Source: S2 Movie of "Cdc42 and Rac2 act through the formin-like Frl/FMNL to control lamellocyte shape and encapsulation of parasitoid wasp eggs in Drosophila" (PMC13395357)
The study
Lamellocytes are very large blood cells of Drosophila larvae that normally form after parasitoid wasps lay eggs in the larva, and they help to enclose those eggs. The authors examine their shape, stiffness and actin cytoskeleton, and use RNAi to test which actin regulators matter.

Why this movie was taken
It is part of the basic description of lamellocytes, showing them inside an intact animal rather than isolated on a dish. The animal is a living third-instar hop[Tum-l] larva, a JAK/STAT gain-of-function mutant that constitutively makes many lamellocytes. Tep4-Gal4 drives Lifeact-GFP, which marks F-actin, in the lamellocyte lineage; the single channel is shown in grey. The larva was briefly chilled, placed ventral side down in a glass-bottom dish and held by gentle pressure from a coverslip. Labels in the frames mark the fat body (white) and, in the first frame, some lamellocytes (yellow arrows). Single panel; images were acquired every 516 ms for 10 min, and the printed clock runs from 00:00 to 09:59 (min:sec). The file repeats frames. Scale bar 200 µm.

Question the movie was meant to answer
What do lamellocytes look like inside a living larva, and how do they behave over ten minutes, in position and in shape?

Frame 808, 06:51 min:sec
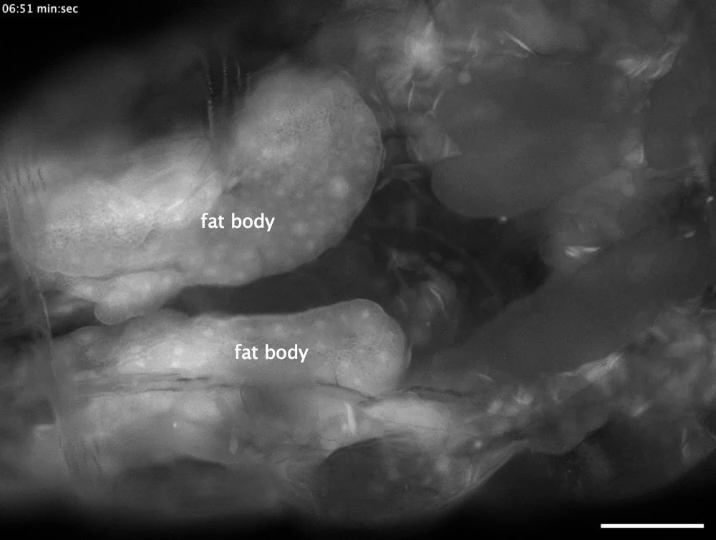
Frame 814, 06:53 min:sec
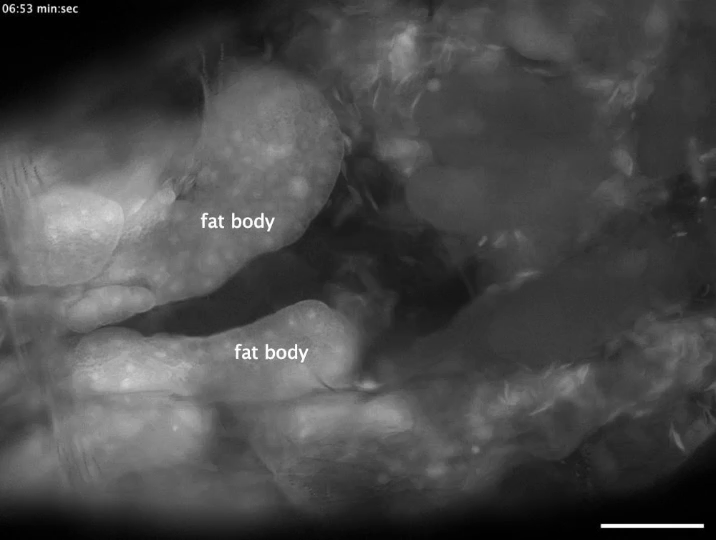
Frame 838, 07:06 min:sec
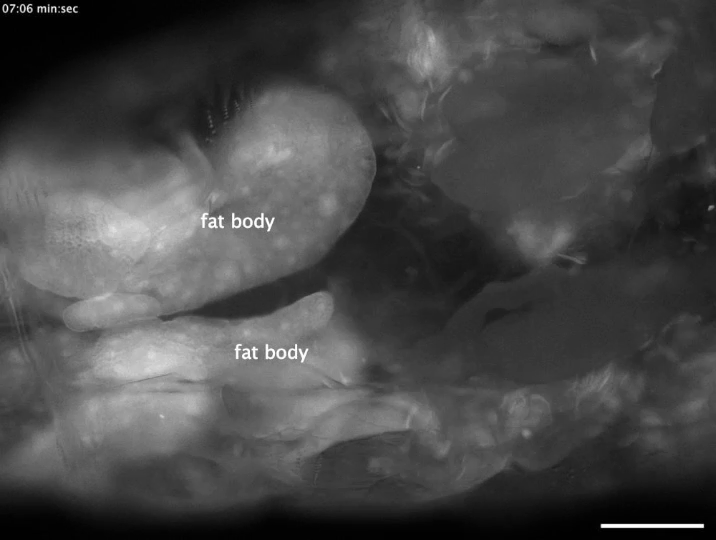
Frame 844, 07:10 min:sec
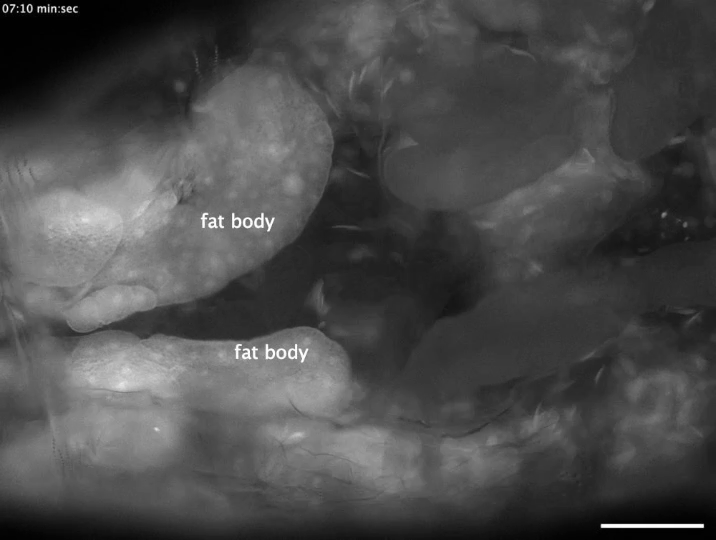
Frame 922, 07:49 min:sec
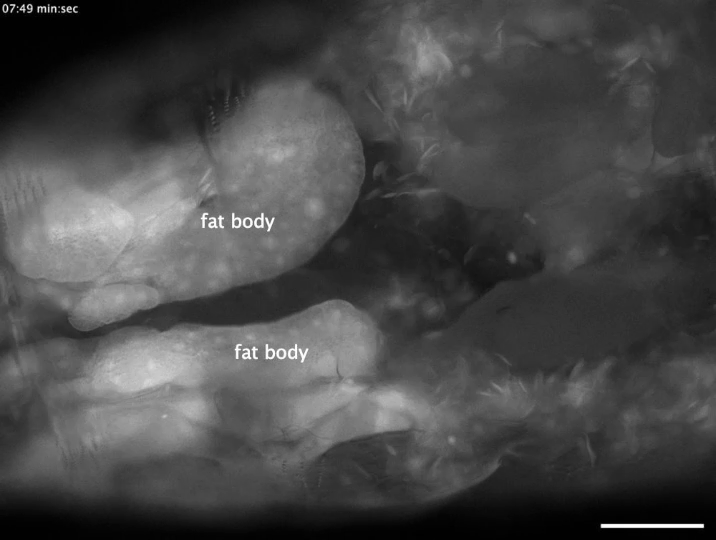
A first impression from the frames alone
A free lamellocyte carries a loop-like curve through fast flow. Seen: a looped cell about 40 µm across appears at 07:15, is carried nearly 90 µm in one second and shows the same loop at 07:21. Retained cells also keep their curves: a cup-shaped one from about 00:25 to 03:46 and a bowed sliver at 04:08-04:24. Inference: curvature is not simply imposed by contact with tissue and may be a preset shape of a stiff actin-supported sheet. A concave disc could help fit a wasp egg's surface, which this movie does not test. Identity over six seconds and the possibility of two overlapping cells limit confidence.

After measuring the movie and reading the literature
One curled object drifting in a larva
In a living fly larva, one C-shaped object about 40 µm wide, either one curled blood cell or two overlapping ones, jumps almost 100 µm in a second and stays recognisable for four to five seconds; the authors already describe curved, rigid cells on glass, and whether cells floating free keep a preset curve is untested.

Lamellocytes are large thin blood cells that help wrap wasp eggs. The reader proposed that one was carried through fast flow with a fixed loop, and that the curve is preset by stiff actin. The tests this needs (3D shape, one cell or two, freedom from contact, actin loss in suspension) cannot be run on this single-plane movie.

What is seen is one object in one larva. From 857 (07:16) a C-shaped signal about 40 µm across lies off the lower fat body lobe. It moves about 97 µm to frame 859 while the lobe moves about 12 µm, so this is not drift. It then shifts 8-17 px per step and stays within 10 degrees of its first angle: one fast step, not sustained fast flow. In 3 of 5 other frames it matches better than in any of 95 null frames searched identically; 865 is equalled once and 867 fails. Against a second null from other bright objects, only 1 of 5 stands out.

Whether it is one cell is open. Edge and arc move together within 1-2 px in four of the five comparisons, but a gap appears at 865 and they diverge at 867. I put one curled cell at about 50%, two overlapping at 35%, and a flat disc in projection at 15%. I first thought neighbours travelled with it; a wider search found none of six patches doing so in the jump, so I withdraw that.

Nearby cells give no support for general curling: 0 of 45 sampled bright objects are strongly bent, and most clear slivers look straight or slightly bowed. This count is limited, because the measure recovers synthetic arcs yet reads only the loop's bright edge. The two retained examples exist by eye, but the cup is followed only by position and the sliver changes bend and tilt.

Ex vivo, curved cells appear in 2 of 4 movies opened (S1, S3). In S1 bowl-like cells look curved over 45 minutes, but a ribbon-like one changes its bend, which counts against a rigid preset shape. These were judged by eye.

The source already calls such cells "very rigid, curved, disc-shaped", reports rigid discs in S2, and credits actin. No main figure shows the in vivo experiment. The other two papers I opened, by keyword, do not address curvature in flow in the passages returned.

Verdict: a brief, ambiguous in vivo example of a shape already described. Cause, preset curvature and egg fit remain untested.

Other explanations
(a) Two or more overlapping cells (about 35%). For: edge about 89 versus arc about 55 grey levels, gap at 865, divergence at 867, crowded neighbours. Against: edge and arc co-move within 1-2 px in 4 of 5 frames compared with 859.
(b) One flat or slightly bowed disc with a bright tilted rim, looped by projection (about 15%). For: faint fill inside, mostly straight slivers nearby. Against: left side open, upper edge distinct.
(c) Separate question of cause: curve held by contact or tether, compatible with any of the above. For: after one jump it lingers and does not turn. Against: no strand resolved and co-movement with neighbours not shown. Undecided.
(d) Drift or stage artefact (under 5%): it moves 48 px when the lobe moves about 6.

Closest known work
Nearest: PMC13395357 (source, opened): curved rigid discs ex vivo, discoid cells in flow in vivo. Left as new: only one unmeasured C-shaped object followed for 4-5 s in vivo. PMC4945071 (opened by keyword twice): classes of circulating and egg-attached lamellocytes; the passages returned do not address bend in flow. PMC9818912 (opened by keyword): large flat lamellocytes in culture, in vivo viewing limited; nothing on curvature in flow in the passages returned. PMC2988793, PMC7349765: abstracts' openings only, not opened.

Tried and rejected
Rotation-allowed template with matched null (supports 3 of 5 frames); persistence null from other objects (supports 1 of 5); edge/arc tracking (one unit to 865, not 867); neighbour co-movement (first seen in a narrow search with weak r 0.70-0.79, not reproduced in a wider one, so withdrawn); bend survey (0 of 45, but insensitive to the loop); lobe tracking (rules out drift). S7 drug-treated cells are already spread on concanavalin A and do not test suspended shape.

